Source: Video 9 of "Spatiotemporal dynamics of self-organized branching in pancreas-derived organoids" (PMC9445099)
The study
The authors embed single primary mouse pancreatic ductal adenocarcinoma cells in floating collagen I gels, let them grow into organoids over about 13 days, and film growth, cell movement and the surrounding matrix at different ages.

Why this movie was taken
It is one of several movies, at different ages, used to follow the matrix around an organoid. It covers days 7 to 9 of culture, with no drug treatment mentioned. Bright field (grey) shows the organoid. Green dots are 3 µm fluorescent beads mixed into the collagen before it set; they are not cells, and their displacement reports movement of the matrix. The paper's main cells come from Ptf1a-Cre; Kras-G12D mice; the caption does not name the line. Single panel, confocal maximum projection of 2 slices 4.99 µm apart, so parts of the organoid are out of focus. One frame every 15 min, 256 frames, about 64 h. The printed clock is hh:mm and appears to restart after 60 h, so the last frame reads 03:45. Scale bar 100 µm.

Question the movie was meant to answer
How do the organoid and the beads around it move over this period, and does the pattern of matrix movement change with time?

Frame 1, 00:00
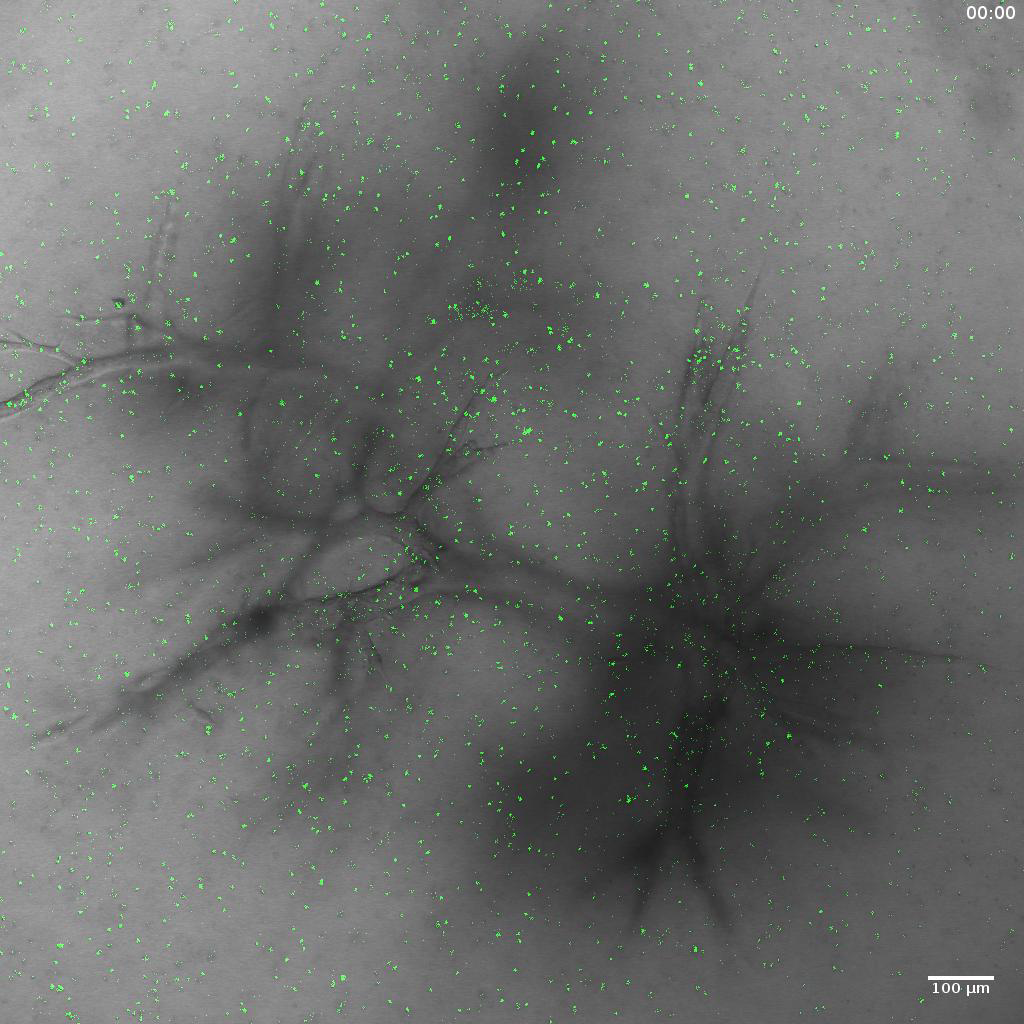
By day 7, what began as a single pancreatic cancer cell has become a branched multicellular organoid, already well into its invasive, branch-extending phase. From a dense, partly out-of-focus core, long arms radiate hundreds of micrometres into the collagen, and the whole structure spans more than a millimetre. Many arms taper to thin points, and some fork, such as the pair below the core. On the side away from the core, the branches form a more intricate network that appears to enclose islands of gel, though some crossings may be overlaps in depth.

In such organoids, cells proliferate and migrate along the branches, while actomyosin contractility, transmitted through adhesions to collagen, pulls on the fibres. Collagen can transmit that force far, and it can also be remodelled permanently by fibre alignment, compaction or proteolysis. The beads, trapped in the gel, report the net displacement of the matrix: movement toward a branch would suggest pulling, movement away pushing or relaxation.

Beads are scattered throughout the gel but look denser beside several branches, particularly near the upright arms above the core and within the branch network. This may be collagen already compacted by earlier pulling, but uneven bead mixing could look the same. One frame cannot show whether the matrix is moving now.

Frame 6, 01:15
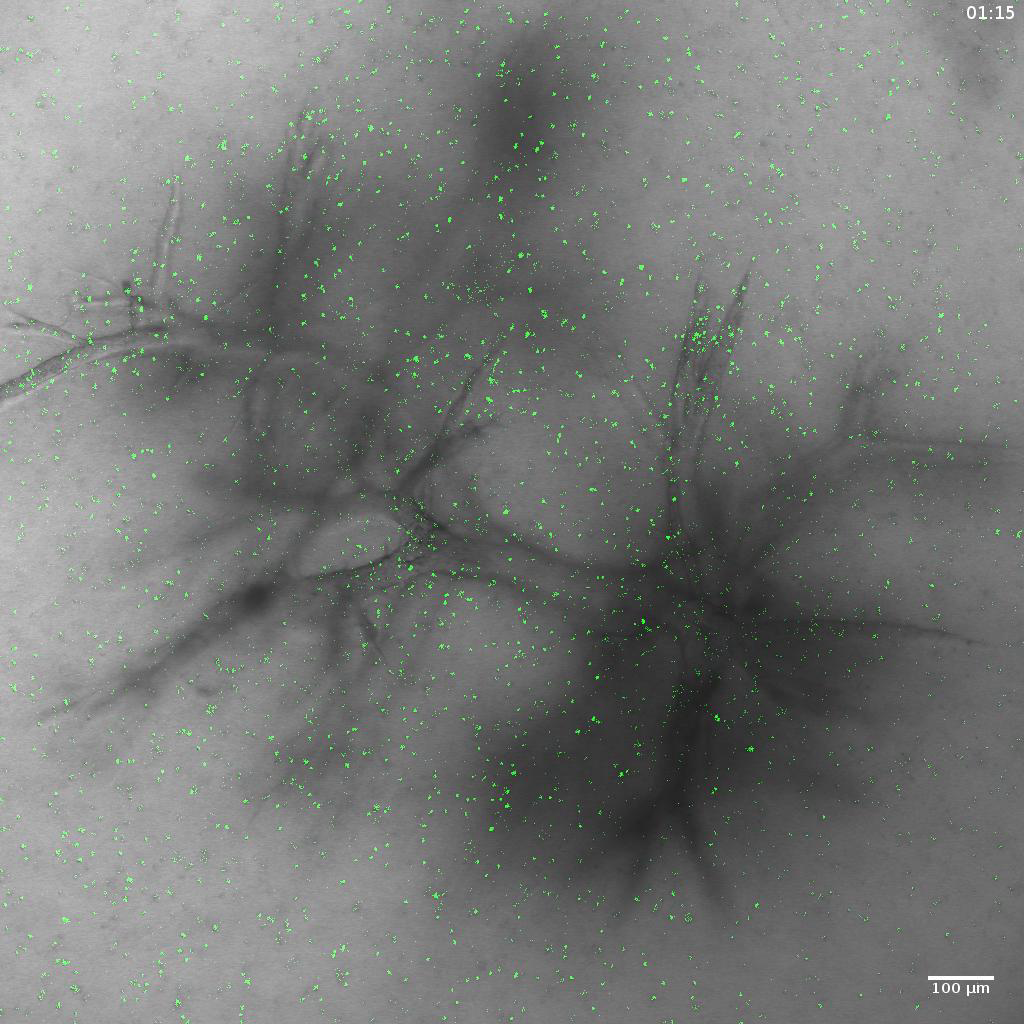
Over these 75 minutes the organoid and its gel mostly travel together, and the gel also draws together slightly. The core, the network and its dark node, and the long side arm all shift in the same direction, roughly along the upright arms from base to tip. The shift is graded: beads beyond the upright arms move about 23 µm, those around the core about 30 µm and those below it about 35 µm. Beads also close in sideways, so the gel shortens by roughly 1.3% along both axes. A shared drift cannot do that, but convergence across the whole field, with no single branch as its target, does not prove cell traction either. A floating gel settling or shrinking slightly after handling could produce it, as could tension from the organoid acting on the whole gel.

The branching pattern is unchanged, and the beads beside the upright arms keep their clustering. One upright arm's tip looks shorter and blunter and does not follow the shift. Its cells may have withdrawn a fine protrusion, but focus also changed, blurring the loop in the network, so retraction is not established.

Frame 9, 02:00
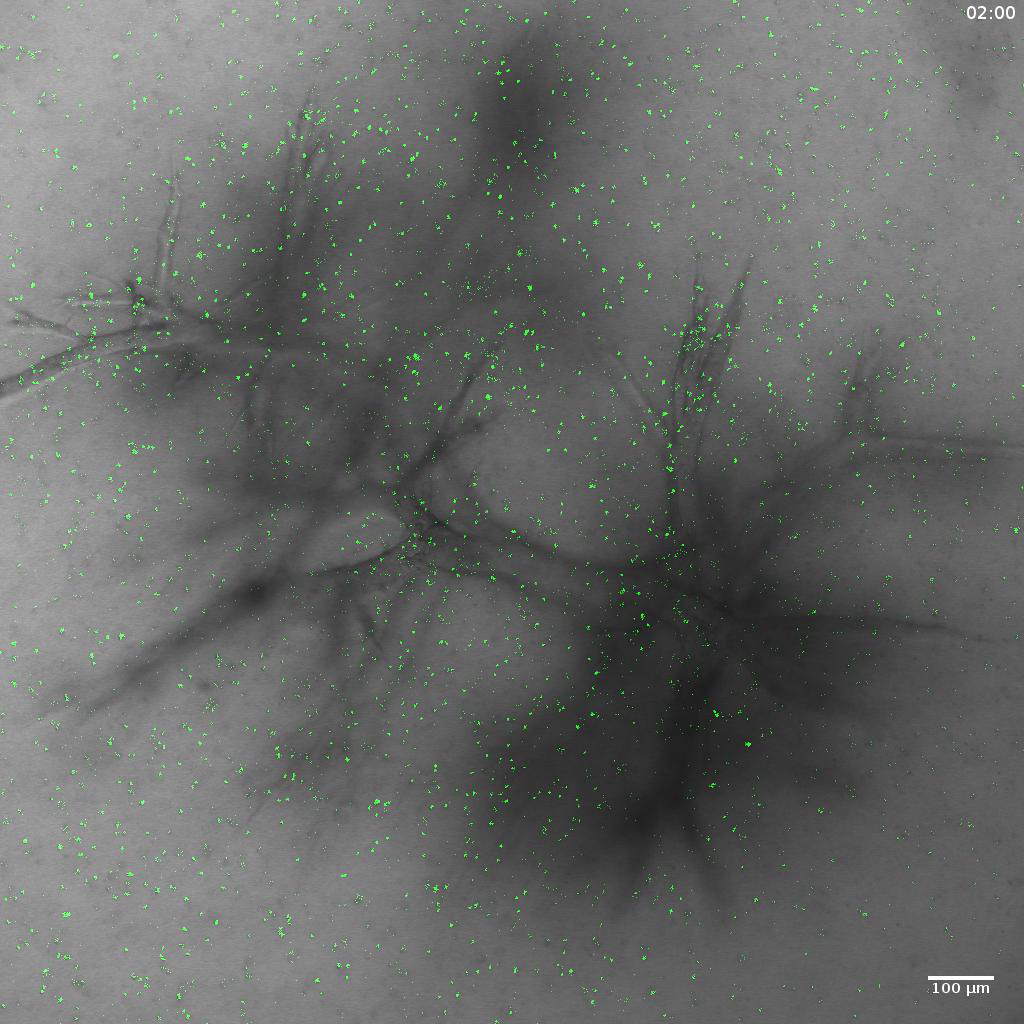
The shared movement of organoid and gel is slowing, while the gel keeps drawing together. Over these 45 minutes, beads around the core and the forked arms below it move only about 5–8 µm, in the same direction as before, and the network's dark node travels with them. That is less than half the earlier pace, as expected if a floating gel is settling after handling.

Beads beyond the upright arms move only about 2 µm, so the gel shortens by about 0.5% along the arms and about 0.3% across them. Convergence on both axes is hard to get from a simple tilt. Either contractile cells are shortening the gel, or the gel itself is still equilibrating; a movement that weakens along with the drift favours the second. No branch shows resolvable pulling of its own.

The branching pattern is unchanged, and beads remain clustered beside the upright arms. Both of those arms now taper to thin points again, so the shortening noted earlier was probably a loss of focus rather than cells withdrawing a protrusion. Their apparent lengthening is equally weak evidence for growth.

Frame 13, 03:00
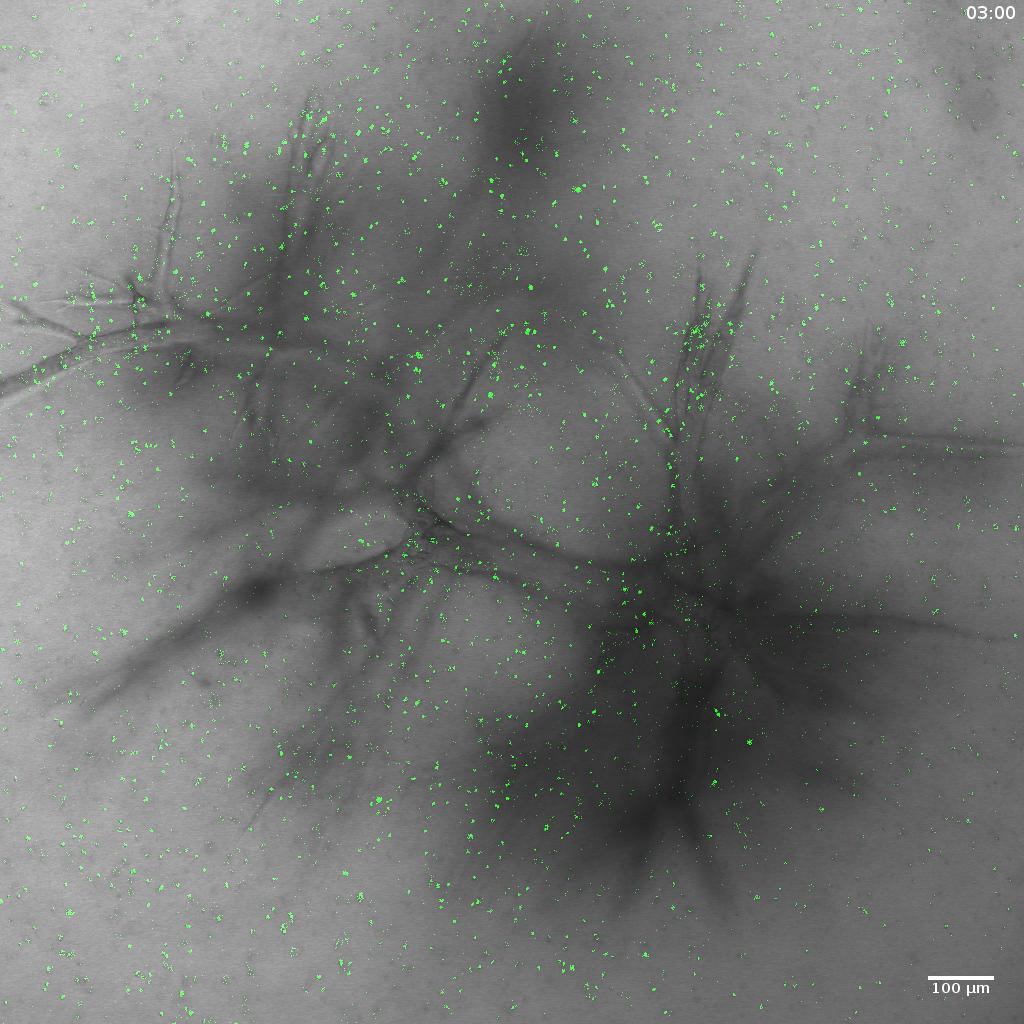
The shared drift has almost stopped, leaving an organoid that sits nearly still in its gel with no branch visibly reeling in matrix. Over this hour, beads around the core and forked arms move only about 3–5 µm, partly sideways and partly in the earlier direction.

The gel still draws together, but more slowly: beads beyond the upright arms barely move along the arm axis while those below the network come up about 4 µm, and the field shortens by about 0.3% along the arms and 0.1% across them. This convergence fades together with the drift, so a gel settling to equilibrium explains it at least as well as cell traction. Beads on either side of a single arm do not visibly converge.

Several thin branches, including one bordering the large gel island, look sharper or longer. Many sharpen together, so they have probably come into focus; cell advance is not established. Any traction is probably slow or balanced by the stretched collagen.

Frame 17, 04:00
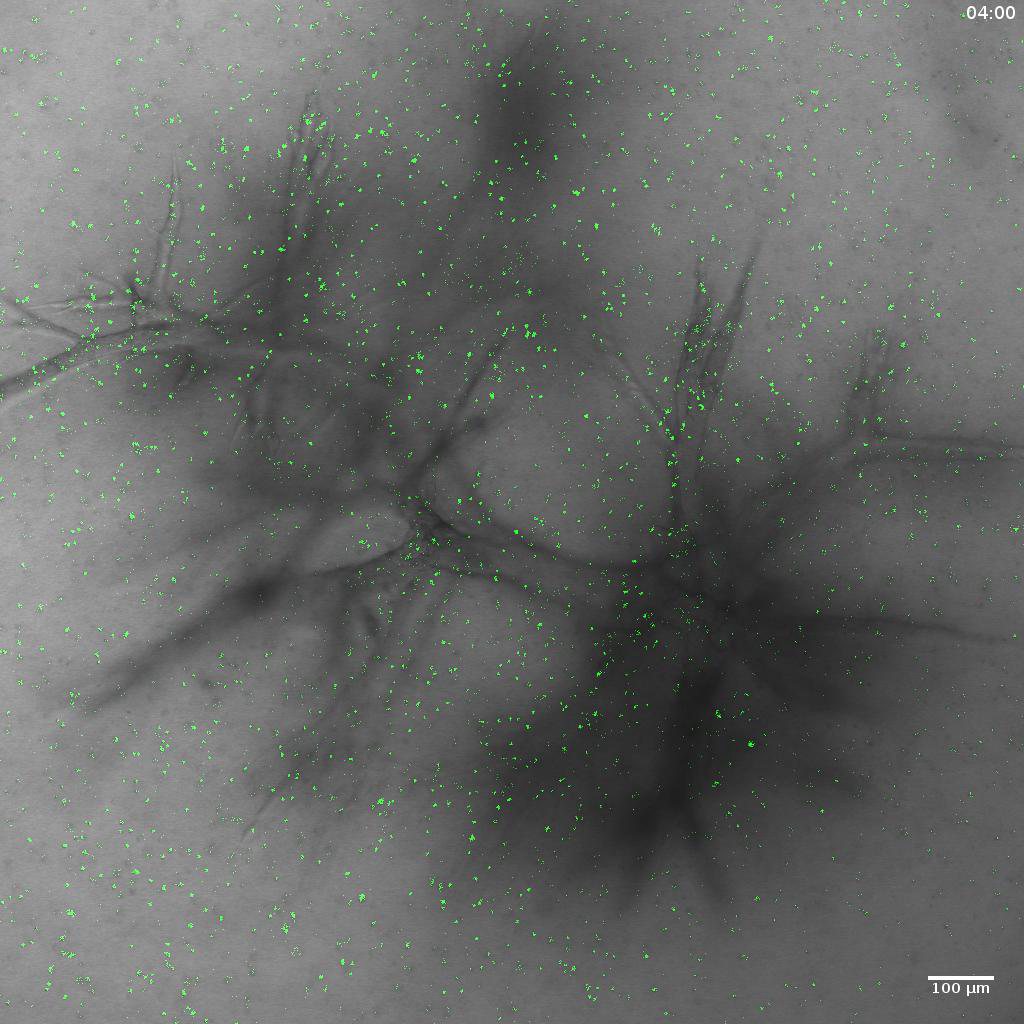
The organoid and its gel are now close to mechanical rest, and the branches still pull in no detectable matrix of their own. Over this hour the distinct beads beside the core move only about 2–5 µm. The shift runs against the earlier drift, from arm tip toward base, and it is graded: beads beyond the upright arms come back about 5 µm, those below the network less than 1 µm. The gel therefore shortens by another 0.3% along the arms but not across them. Shortening on one axis together with a reversal fits gel rocking or late settling better than sustained cell pulling, though weak traction is not excluded.

Beads do not converge on any arm from both sides. Fewer bright beads show around the upright arms, while one loop branch fades and other branch edges change sharpness. A focus shift explains this better than cells displacing or digesting collagen.

The branching pattern holds, with no convincing extension or retraction. Cells may be holding the collagen under steady tension, since unchanging force would not move the beads.

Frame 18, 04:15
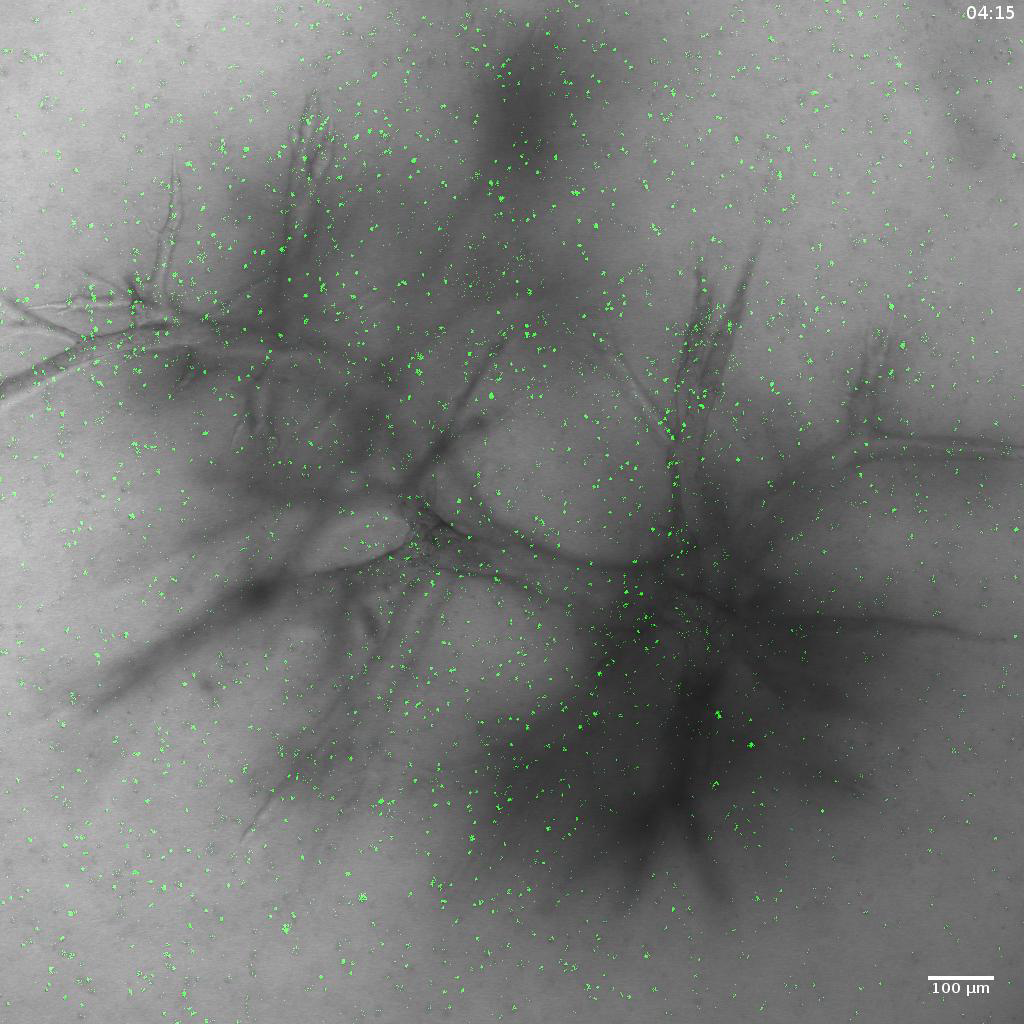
The organoid and its collagen are at rest over these 15 minutes. The distinct beads beside the core and forked arms hold position to within about 1–2 µm, as do bead groups beyond the upright arms, so the small reversed shift seen over the previous hour has not continued. That favours a brief stage or gel movement over a sustained pull by the cells.

What changes is the plane in focus. The thin loop branch that had faded is distinct again, strands below the network's node sharpen, and bead brightness changes in many places without matching displacement. The loop's return supports the view that its cells never withdrew, and beads that brighten or dim are probably entering or leaving the thin imaged slab.

No arm convincingly advances or retracts. The cells may still be holding the collagen under steady tension, but 15 minutes is too short to exclude slow traction or matrix remodelling.

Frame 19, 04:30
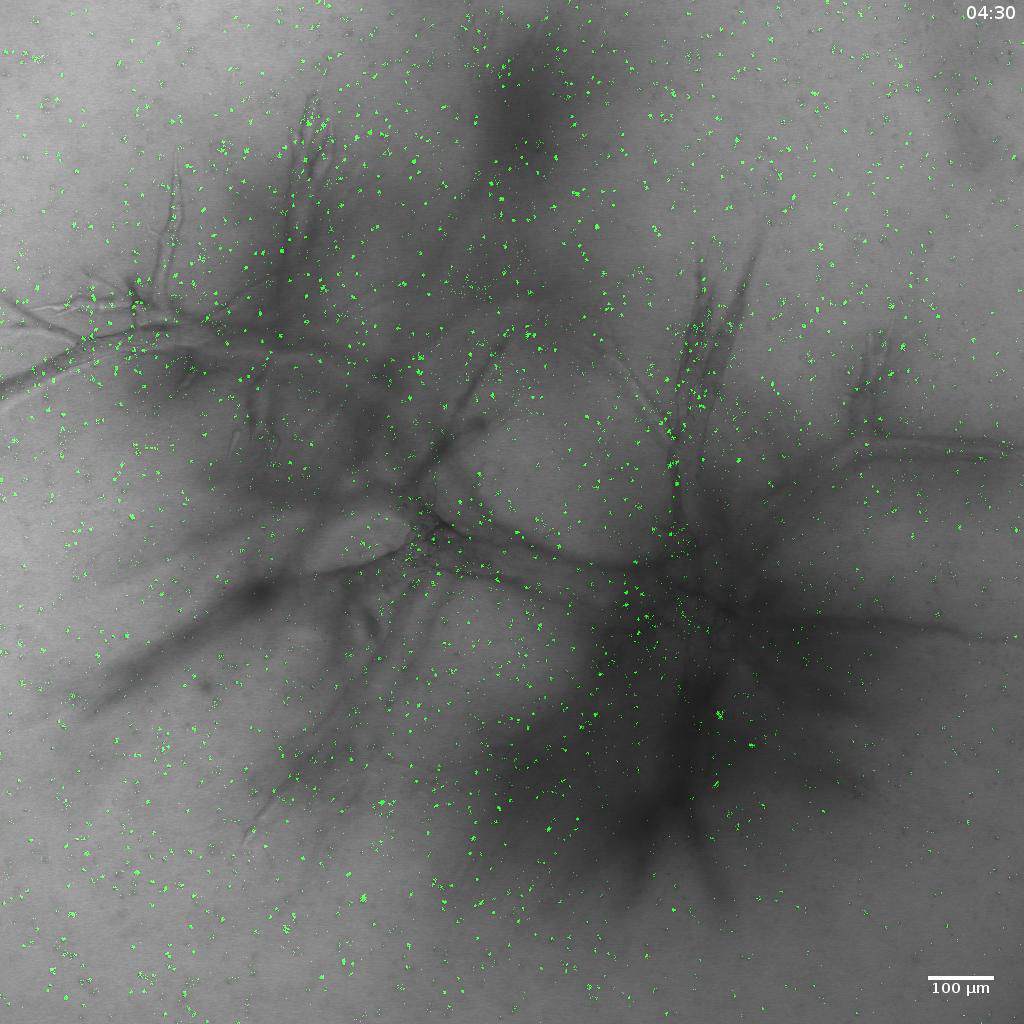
The organoid and its collagen stay at rest for another 15 minutes. Distinct beads beside the core, out in the gel below the network and beyond the upright arms all shift together by only about 1–2 µm, close to the limit of what can be measured here. Beads on opposite sides of a branch do not converge, so the cells produce no detectable net pull on the matrix.

The arms keep their forks and reach, with no convincing advance or withdrawal. The core and its surroundings look darker, but so does most of the field, so this reflects dimmer transmitted light rather than cells piling up. The thin loop branch softens again while other edges sharpen, supporting the earlier reading that focus, not cell movement, makes it come and go.

Two quiet intervals in a row fit either steady, balanced tension or traction too slow to show in half an hour; displacement over many hours is needed to separate them.

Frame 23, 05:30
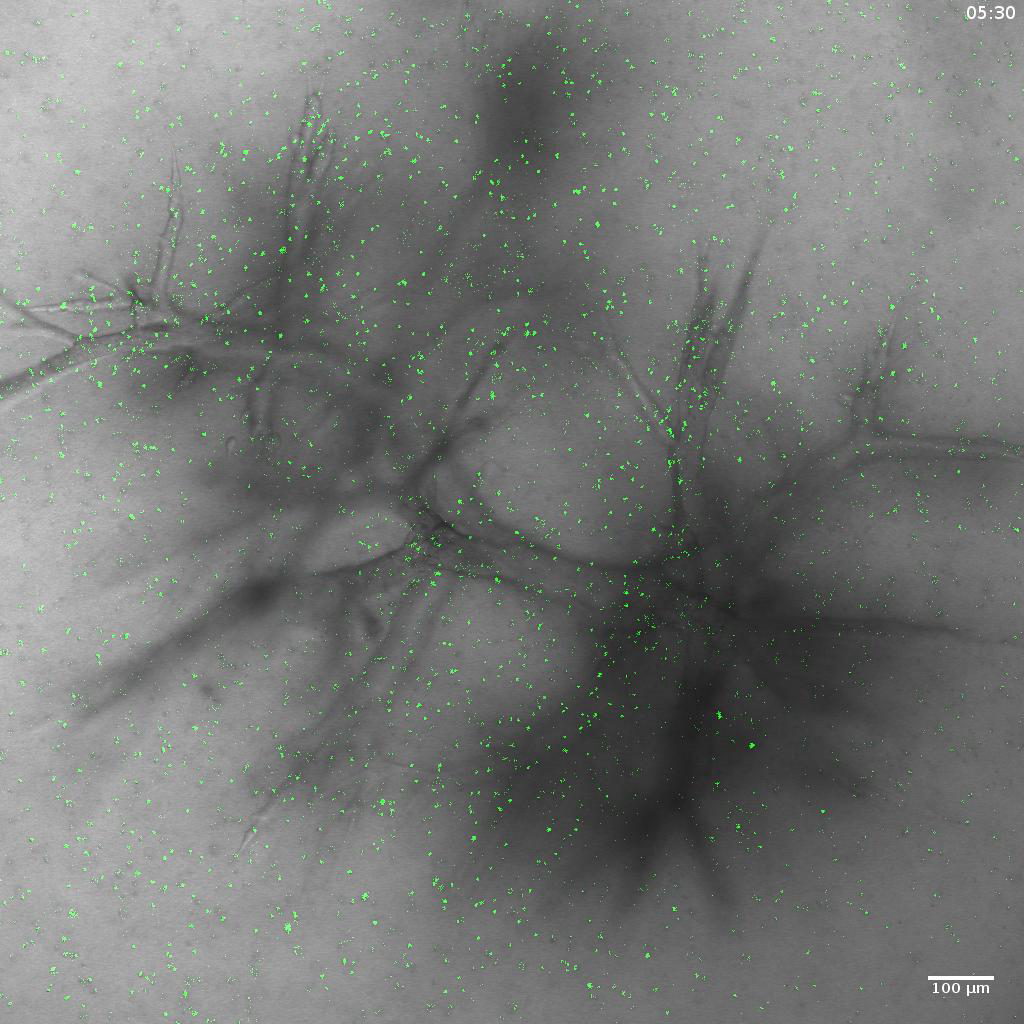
The organoid and its collagen remain at mechanical rest for another hour, so the quiet phase now extends over roughly 90 minutes. The two brightest beads beside the core hold position to within about 2 µm throughout, and distinct beads below the network shift by no more than 2–3 µm. No flow toward the branches can be resolved, and the branching pattern is the same.

Several fine processes, including the short arms rising from the long side arm, now look sharper and reach farther. The thin loop branch and the distant arm tips sharpen too, while other beads dim in place, so a focal change explains this better than cells suddenly advancing together. The field has also brightened again, supporting the view that its earlier darkening was optical.

The cells may be pulling against collagen that resists with equal tension, or traction may be weak or slow; still beads cannot tell these apart. If the gel was compacted around the branches before filming, it is not detectably compacting further now.

